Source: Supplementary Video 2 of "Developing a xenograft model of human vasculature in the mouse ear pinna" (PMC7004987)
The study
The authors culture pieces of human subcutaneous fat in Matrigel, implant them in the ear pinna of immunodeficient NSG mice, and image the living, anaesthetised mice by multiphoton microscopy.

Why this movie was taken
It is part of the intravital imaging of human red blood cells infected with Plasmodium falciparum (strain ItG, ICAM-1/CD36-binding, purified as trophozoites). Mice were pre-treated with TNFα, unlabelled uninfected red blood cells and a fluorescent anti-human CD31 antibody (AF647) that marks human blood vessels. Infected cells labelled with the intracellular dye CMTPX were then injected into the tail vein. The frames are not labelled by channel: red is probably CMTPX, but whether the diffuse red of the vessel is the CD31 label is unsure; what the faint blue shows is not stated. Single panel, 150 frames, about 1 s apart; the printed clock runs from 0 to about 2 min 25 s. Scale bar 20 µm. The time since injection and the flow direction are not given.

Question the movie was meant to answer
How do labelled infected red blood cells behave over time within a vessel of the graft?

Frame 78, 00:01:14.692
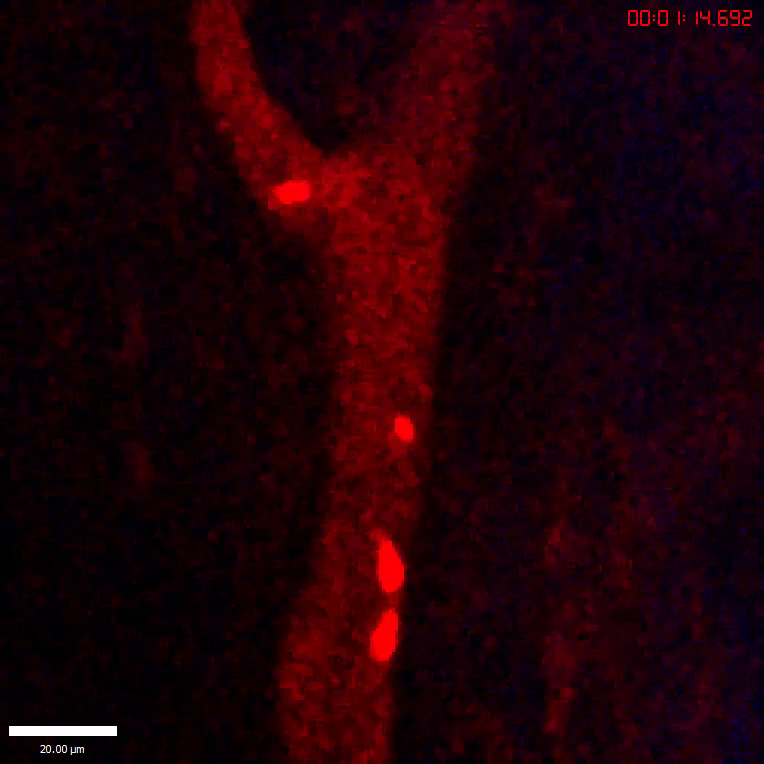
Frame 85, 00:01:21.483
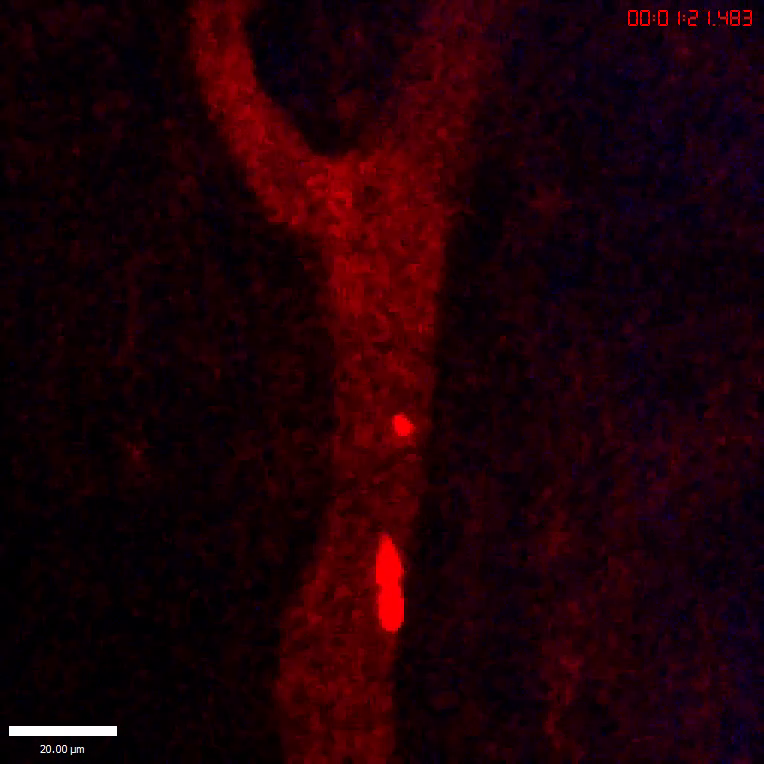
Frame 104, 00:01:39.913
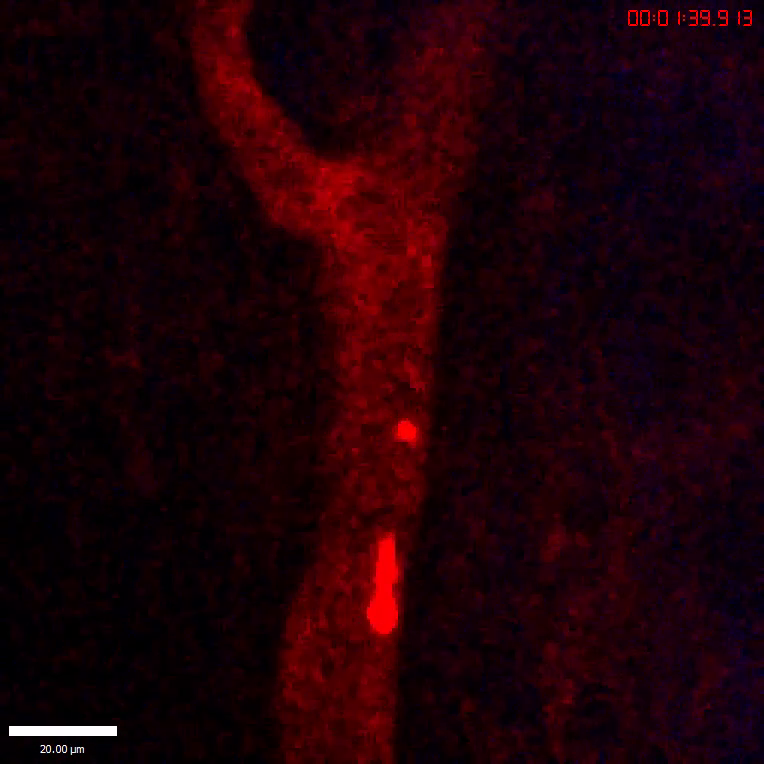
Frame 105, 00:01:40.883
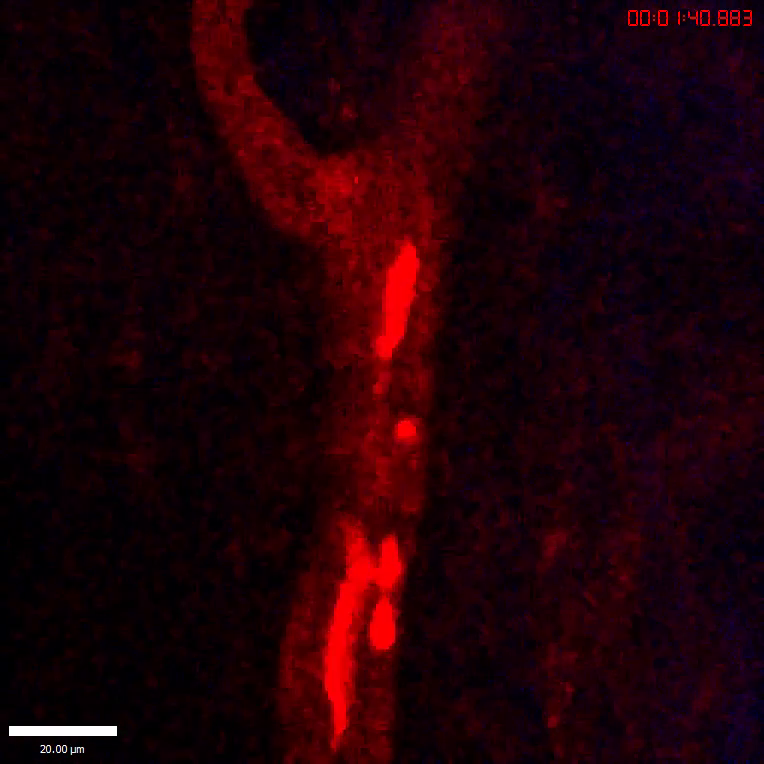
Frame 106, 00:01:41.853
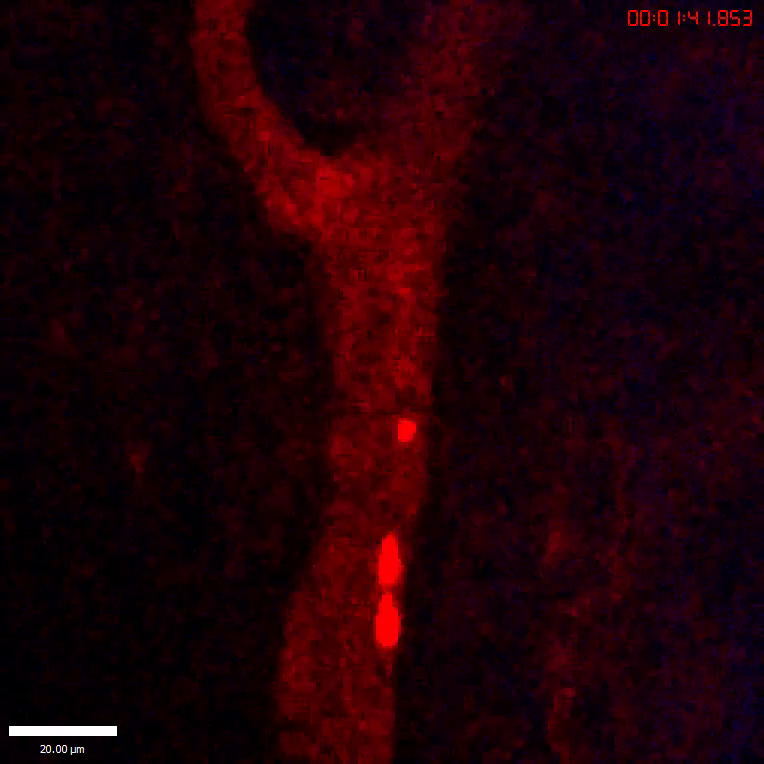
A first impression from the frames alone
An attached body recoils upstream, then is stretched out again and recoils again. Seen: between frames 81 and 84 the larger body moves back about 6-7 µm toward the junction at roughly 2 µm/s. The smaller cell and the junction-side body stay within about 1 µm, so tissue drift cannot explain it. It moves out again around frames 103-105 and draws back by about frame 108. Known: infected red cells dragged by shear normally slip downstream, so upstream motion is unexpected. Inference: an elastic tether may recoil when shear drops. Brief flow reversal, or a dye-carrying leukocyte that shortens, could also do this.

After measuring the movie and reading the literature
A held cell moves back against the flow
In one vessel of human tissue grafted into a mouse ear, one of four held cells labelled as malaria-infected slid along the wall, moved back about 7-8 µm against the flow until it touched a newly caught cell, and did a smaller version of the same again before it disappeared; why it did so was not tested.

The cause of this event could not be tested: flow at the moment of return is not measurable in this movie. Two attempts at a flow proxy failed, the second with bright cells masked. What can be said firmly is the motion, in one cell of four held in this vessel.

That cell was caught in frame 48 and crept downstream in steps until frame 81, about 10 µm below where it had settled in frames 49-58. In frame 75 a second cell lodged where the first had landed. Six seconds later the first came back, 7.2 µm by centroid and about 8 µm by its far edge between frames 81 and 86. A resting body jitters about 0.2 µm per frame. The upper cell moved under 1 µm, the small cell 0.3 µm, and tissue drift was at most 0.4 µm. It stopped on touching its neighbour. Between frames 102 and 105 it was drawn out 5 µm, then came back 2.8 µm by frame 108 and 4.3 µm by frame 112; these steps are smaller and the evidence is weaker. It was gone at frame 116.

Flow probably runs downward: an object, if one cell, descends through frames 110-112, and held cells slip that way. The second pull coincides with long streaks of passing cells in frame 105, and the cell lies back when compact, slow cells pass in frames 111-112. That suits a spring: stretched in fast flow, relaxed in slow. But of four fast-streak frames only one had an out-and-back excursion; one had a lasting slip and two nothing. The second outward motion also began before its streaks. No tether is visible. An elastic anchor is thus the leading guess, short of even odds. A brief reversal of flow and attraction to the neighbour both remain open; both returns ended at that neighbour, and none preceded its arrival. A crawling leukocyte is unlikely from size, speed and kept area.

Nothing comparable occurs in about five held bodies of the two other movies, where usable draw-backs stay below 2 µm.

The paper reports only adherence and occlusion here. Figure 4b marks one site '1' at 00:47 and 02:25, but tracking suggests two different cells. Figure 3 and Supplementary Figure 5 do not bear on it. Flow-drawn tethers of adhered red cells are long known. What is left as new is a small upstream return of one cell in a living graft, with its mechanism untested.

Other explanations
1) Brief flow stop or reversal moving a loosely held cell (about 27%). For: flow varies; the trunk at y=660 widens from about 18.5 to 22 µm over f60-85. Against: 2 of 2 held neighbours do not shift, though firm attachment explains that; no labelled cell is seen moving up. Not excluded. 
2) Adhesion to, or a link with, the upper cell drawing it in (about 20%). For: both returns end at contact with that cell, and none occurred before it arrived in f75 (the f70 step of 1.1 µm is isolated). Against: a gap of about 4 µm had to be crossed; the cells later separated. 
3) Dye-carrying leukocyte crawling or shortening (about 5%). For: no leukocyte marker. Against: about 9.6 x 5.5 µm and 34-38 µm2 in saturated display, red-cell sized; area kept; 4 µm/s is far too fast for crawling (established knowledge). 
4) Flipping about one contact (about 4%): normally moves downstream. 
5) Drift, focus, cell swap or splicing (about 2%): against, neighbours, intermediate positions, kept area.

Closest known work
Nearest opened: PMC8228733, a review of red cell tethering; it describes Hochmuth 1973, where adhered red cells in shear grow tethers that lengthen above about 0.15 Pa. Same: a point-held red cell pulled out by flow. Left as new: an upstream return of a cell labelled as infected, in one perfused human vessel (1 cell, 2 returns); the tether itself is not shown here. 
PMC6269544 (opened): infected trophozoites flip with oscillating velocity on endothelium in flow chambers. No upstream return in the passages read. 
PMC7066226 (opened): infected cells roll on CD36, stay stationary and cluster on ICAM-1. No draw-back in the passages read. 
PMC5482833 (opened): ICAM-1 catch bonds under force; bond life, not recoil. 
PMC3561179 (abstract only): intravital P. berghei placenta; local flow affects sequestration. 
PMC10032539 (abstract only): extensible membrane tubes hold T. cruzi in flow; other organism. 
Human-skin-graft intravital work on P. falciparum is a recalled lead my searches did not return, so absence from print is not established.

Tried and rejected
Phase-correlation drift: failed the injected-shift control. Lumen texture as flow meter: contaminated, then masked and still failed its controls, r = 0.03 with the steps. Bridge intensity as proof of a tether: not above blur. Streaks as cause of excursions: only 1 of 4. Neck-based splitting fails when bodies merge (f88, 91, 102), so outer edges at three thresholds were used. Low-threshold Video 3 tracks are noise. Return to the exact old site: rejected, it stopped about 20-37 px short, against the second cell.

